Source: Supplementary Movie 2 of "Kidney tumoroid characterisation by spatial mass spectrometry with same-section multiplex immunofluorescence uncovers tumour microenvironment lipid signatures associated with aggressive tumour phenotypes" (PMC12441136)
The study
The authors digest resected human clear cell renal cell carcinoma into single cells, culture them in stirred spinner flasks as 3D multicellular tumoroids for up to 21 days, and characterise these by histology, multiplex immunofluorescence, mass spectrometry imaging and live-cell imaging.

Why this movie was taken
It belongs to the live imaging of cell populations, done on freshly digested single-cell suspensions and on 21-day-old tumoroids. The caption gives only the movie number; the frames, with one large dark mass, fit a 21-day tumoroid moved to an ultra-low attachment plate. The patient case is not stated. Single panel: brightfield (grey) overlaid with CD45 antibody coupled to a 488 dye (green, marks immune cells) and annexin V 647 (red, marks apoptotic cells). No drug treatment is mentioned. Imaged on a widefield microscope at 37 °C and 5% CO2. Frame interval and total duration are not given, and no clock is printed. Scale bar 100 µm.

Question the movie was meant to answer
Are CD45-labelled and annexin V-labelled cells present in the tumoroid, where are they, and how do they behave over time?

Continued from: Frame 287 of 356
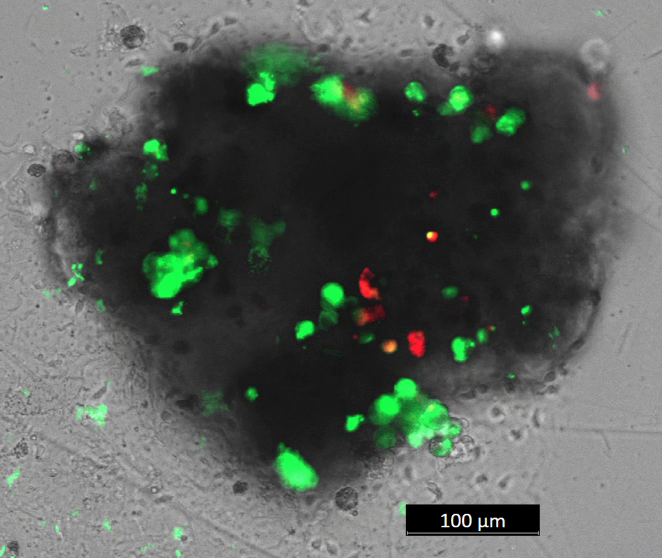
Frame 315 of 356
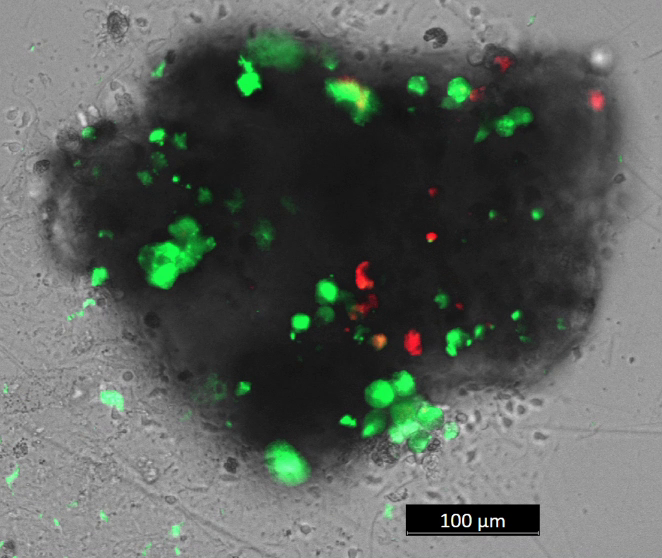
Leukocytes rearrange in another acquisition step, and contacts with dying material that had looked stable now change. At the upper right, the annexin V signal lies beside a different leukocyte, while its two former neighbours line up in an elongated chain; this weakens lasting attachment there. A new annexin V-labelled body appears at the nearby margin, next to a dark, loose cell. It may be newly apoptotic or simply newly in view. The earlier body at that margin brightens again, so its fading was not disappearance.

Along the top edge, annexin V signal thins to a rim overlapping a curved CD45-labelled cell, which fits a phagocyte spreading over debris or a dying leukocyte. Centrally, the upper double-labelled body breaks into dim patches, as in fragmentation, though focus could contribute. The lower one moves about 5 µm away from its large annexin V-labelled neighbour, so its approach was not sustained.

The leukocyte on the plate becomes compact and crawls on, now about 40 µm from the mass, and a bright leukocyte appears at the left margin where only small CD45-labelled pieces lay before. The capped body's CD45 spot faces yet another way. The lacy ring and the dim body give way to one compact CD45-labelled cell slightly higher: the spread cell may have contracted, or its neighbour now hides it.

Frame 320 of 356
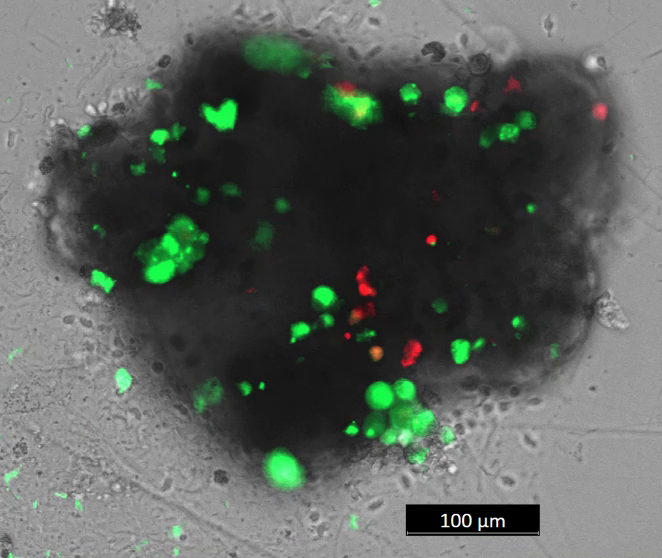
Leukocytes keep travelling, and a single acquisition step carries the irregular, pointed CD45-labelled cell near the top edge roughly 35 µm inward, where it becomes heart-shaped. The diffuse CD45 haze stays behind, supporting two separate cells. Outside the mass, the compact leukocyte on the plate continues its approach and is now about 25 µm from the edge, its third step in the same general direction, which looks more like directed migration than random drift. The chain at the upper right rounds into three distinct bodies still side by side, consistent with loose contact, while the annexin V signal nearby stays with its newer leukocyte neighbour.

The central annexin V crescent pinches into two lobes, as a fragmenting apoptotic cell might, although its earlier shape changes reversed. Beside it, the upper double-labelled body is compact again, so the dim patches I read as possible fragmentation were more likely a focus or shape change. At the top edge, annexin V separates into an outer patch and a spot overlapping CD45; engulfment remains unproven.

The new annexin V-labelled body at the upper right margin persists but moves away from the dark loose cell, so that cell is probably not its source.

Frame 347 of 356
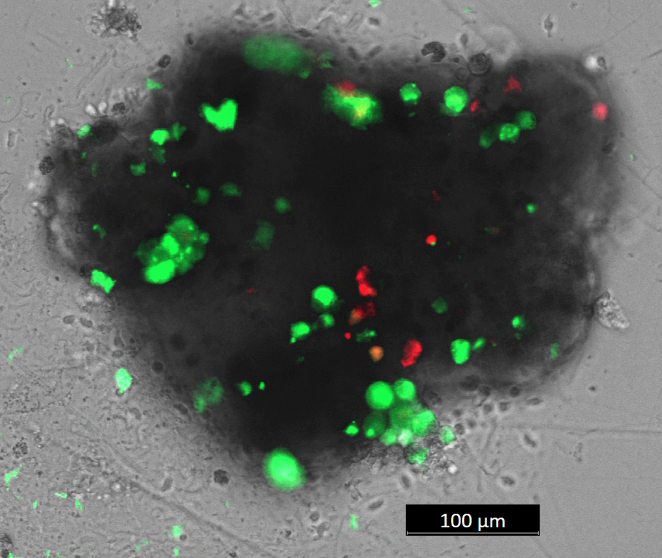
The tumoroid shows no new biology over this stretch: every CD45-labelled leukocyte and annexin V-labelled body keeps its place and outline, as expected while one acquired timepoint is held. The pinched annexin V crescent, the heart-shaped leukocyte and the split annexin V signal at the top edge therefore remain untested since the last step.

The still view does show that the large left cluster is almost entirely free of annexin V. Its leukocytes pack closely and carry CD45 in bright patches, with only a faint trace of annexin V in the upper part. That trace could come from a dying cell beneath or among them, debris held by a phagocyte, or weak background. Since annexin V clearly labels bodies nearer the centre, most leukocytes in this cluster are probably not apoptotic, although cells hidden within it may be reached poorly by the dye. Crowding of leukocytes and sites of visible cell death therefore do not simply coincide.

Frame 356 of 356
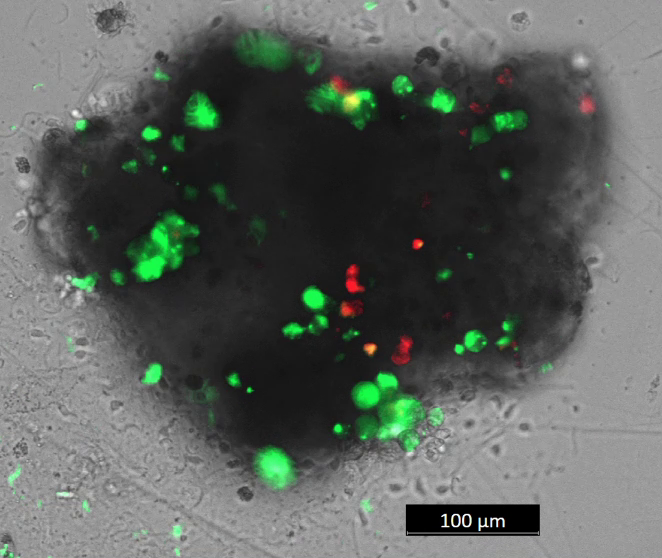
Leukocytes are still reshaping and travelling in this last acquisition step. The leukocyte that left its place on the plate reaches the tumoroid's lower left margin, within about 10 µm of the dark tissue, so the mass appears to gain an immune cell from outside; whether it enters is not shown. The heart-shaped cell near the top edge opens into a fan of fine CD45-labelled ridges, as if spreading folded membrane, which revives the macrophage or dendritic-cell guess without proving it. Two of the three leukocytes at the upper right merge into a block, and a small CD45-labelled body appears between the left cluster and a leukocyte at the margin; it could have come from either.

At the top edge, the annexin V spot stays within CD45 signal that now has similar ridges, which fits a spreading phagocyte holding debris, though engulfment remains unproven. The central crescent keeps its two lobes and its double-labelled neighbour, and the large annexin V-labelled cell below it pinches in two and dims, consistent with apoptotic fragmentation or a focus change. Small annexin V specks now trail beside two leukocytes near the lower right edge. The faint trace in the left cluster persists, making weak background less likely there.

The movie ends with motile leukocytes and annexin V-labelled bodies still few and scattered, without a wave of apoptosis.

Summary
Leukocytes persist and move within a dense kidney-tumour tissue mass, alongside a few cells exposing phosphatidylserine. In frame 1, CD45 marks single cells and edge clusters, while annexin V marks a few bodies, mostly near the centre and top. The movie holds 13 acquired timepoints, most for about 30 frames. Frames give order but not elapsed time, and stillness within a hold means nothing biologically.

Leukocytes repeatedly changed shape and regrouped. The left cluster probably gained a cell between frames 188 and 198, and perhaps another that came from the left margin. A CD45-labelled cell near the top edge moved about 35 µm inward by frame 320, then fanned out by frame 356. A leukocyte spread on the plate, still until frame 257, closed from about 75 to under 10 µm of the mass by frame 356. A lacy, thinly spread CD45 structure stayed in one place for at least ten timepoints while neighbours passed over it.

Central dying material stayed beside CD45-labelled cells throughout, whereas contacts at the upper right changed partners by frame 315. A new annexin V-labelled body appeared at the upper right margin by frame 188 and another nearby by frame 315. Two central bodies pinched into lobes by frames 320 and 356, consistent with apoptotic fragmentation. Total annexin V-labelled area stayed within about 15% of its average, so no wave of death followed.

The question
The movie answers this partly. Both populations are clearly present (frames 1 and 356): CD45-labelled cells across the visible tumoroid and in edge clusters, annexin V-labelled bodies fewer and mostly central or along the top and upper right. "Central" describes the projected image; light scattering largely restricts such imaging to the outer layer of uncleared spheroids (PMC7907228), so these cells probably lie near the surface facing the lens. CD45-labelled cells move, reshape and exchange neighbours (frames 82, 188, 198, 258, 320, 356). Annexin V-labelled bodies mostly stay near their starting places while changing outline, though a small double-labelled one moved about 25 µm at frame 52, and a few appear (frames 188, 315).

The movie does not give speeds, immune cell type or the true fraction dying, because timing is missing and the opaque core may be poorly stained and imaged. Labelled CD45 area falls by about a fifth, which may be fading or lost antibody, focus or real loss. Widefield overlap cannot separate engulfment, leukocyte death and cells at different depths.

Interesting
1. Dying material persists beside leukocytes from frame 1 to 356. One round annexin V-labelled body about 9 µm wide keeps a CD45 spot at all 13 timepoints, facing a different way at most, so it probably turns with the spot attached. Clearance may be slow or these leukocytes poor phagocytes, but the movie may be short. I am confident of persistence, not cause. Confocal imaging with a pH-sensitive label on dying cells and macrophage markers, over a known interval, would test uptake.

2. Leukocyte clusters persist while their members rearrange, the left one stays nearly free of annexin V, and a cell from the plate reaches the margin (frames 258 to 356). Clusters could be adhesive niches that attract cells, or cells trapped together. In another renal carcinoma tumoroid model, CD68-positive cells also cluster at the periphery (PMC10517165). The arrival is fairly certain; attraction is a guess from one cell. CD3, CD68 and HLA-DR staining, tracking of many cells, and blocking of integrins or chemokine receptors would help.

3. CD45-labelled cells differ greatly in form, from compact bodies to a stationary lacy disc, a ridged fan and a smooth body about 30 µm wide at the bottom edge (frame 356). Macrophages may be present, but the large body could be a tight group. My confidence is low to moderate. Nuclear and membrane dyes with lineage markers, imaged in 3D, would decide.

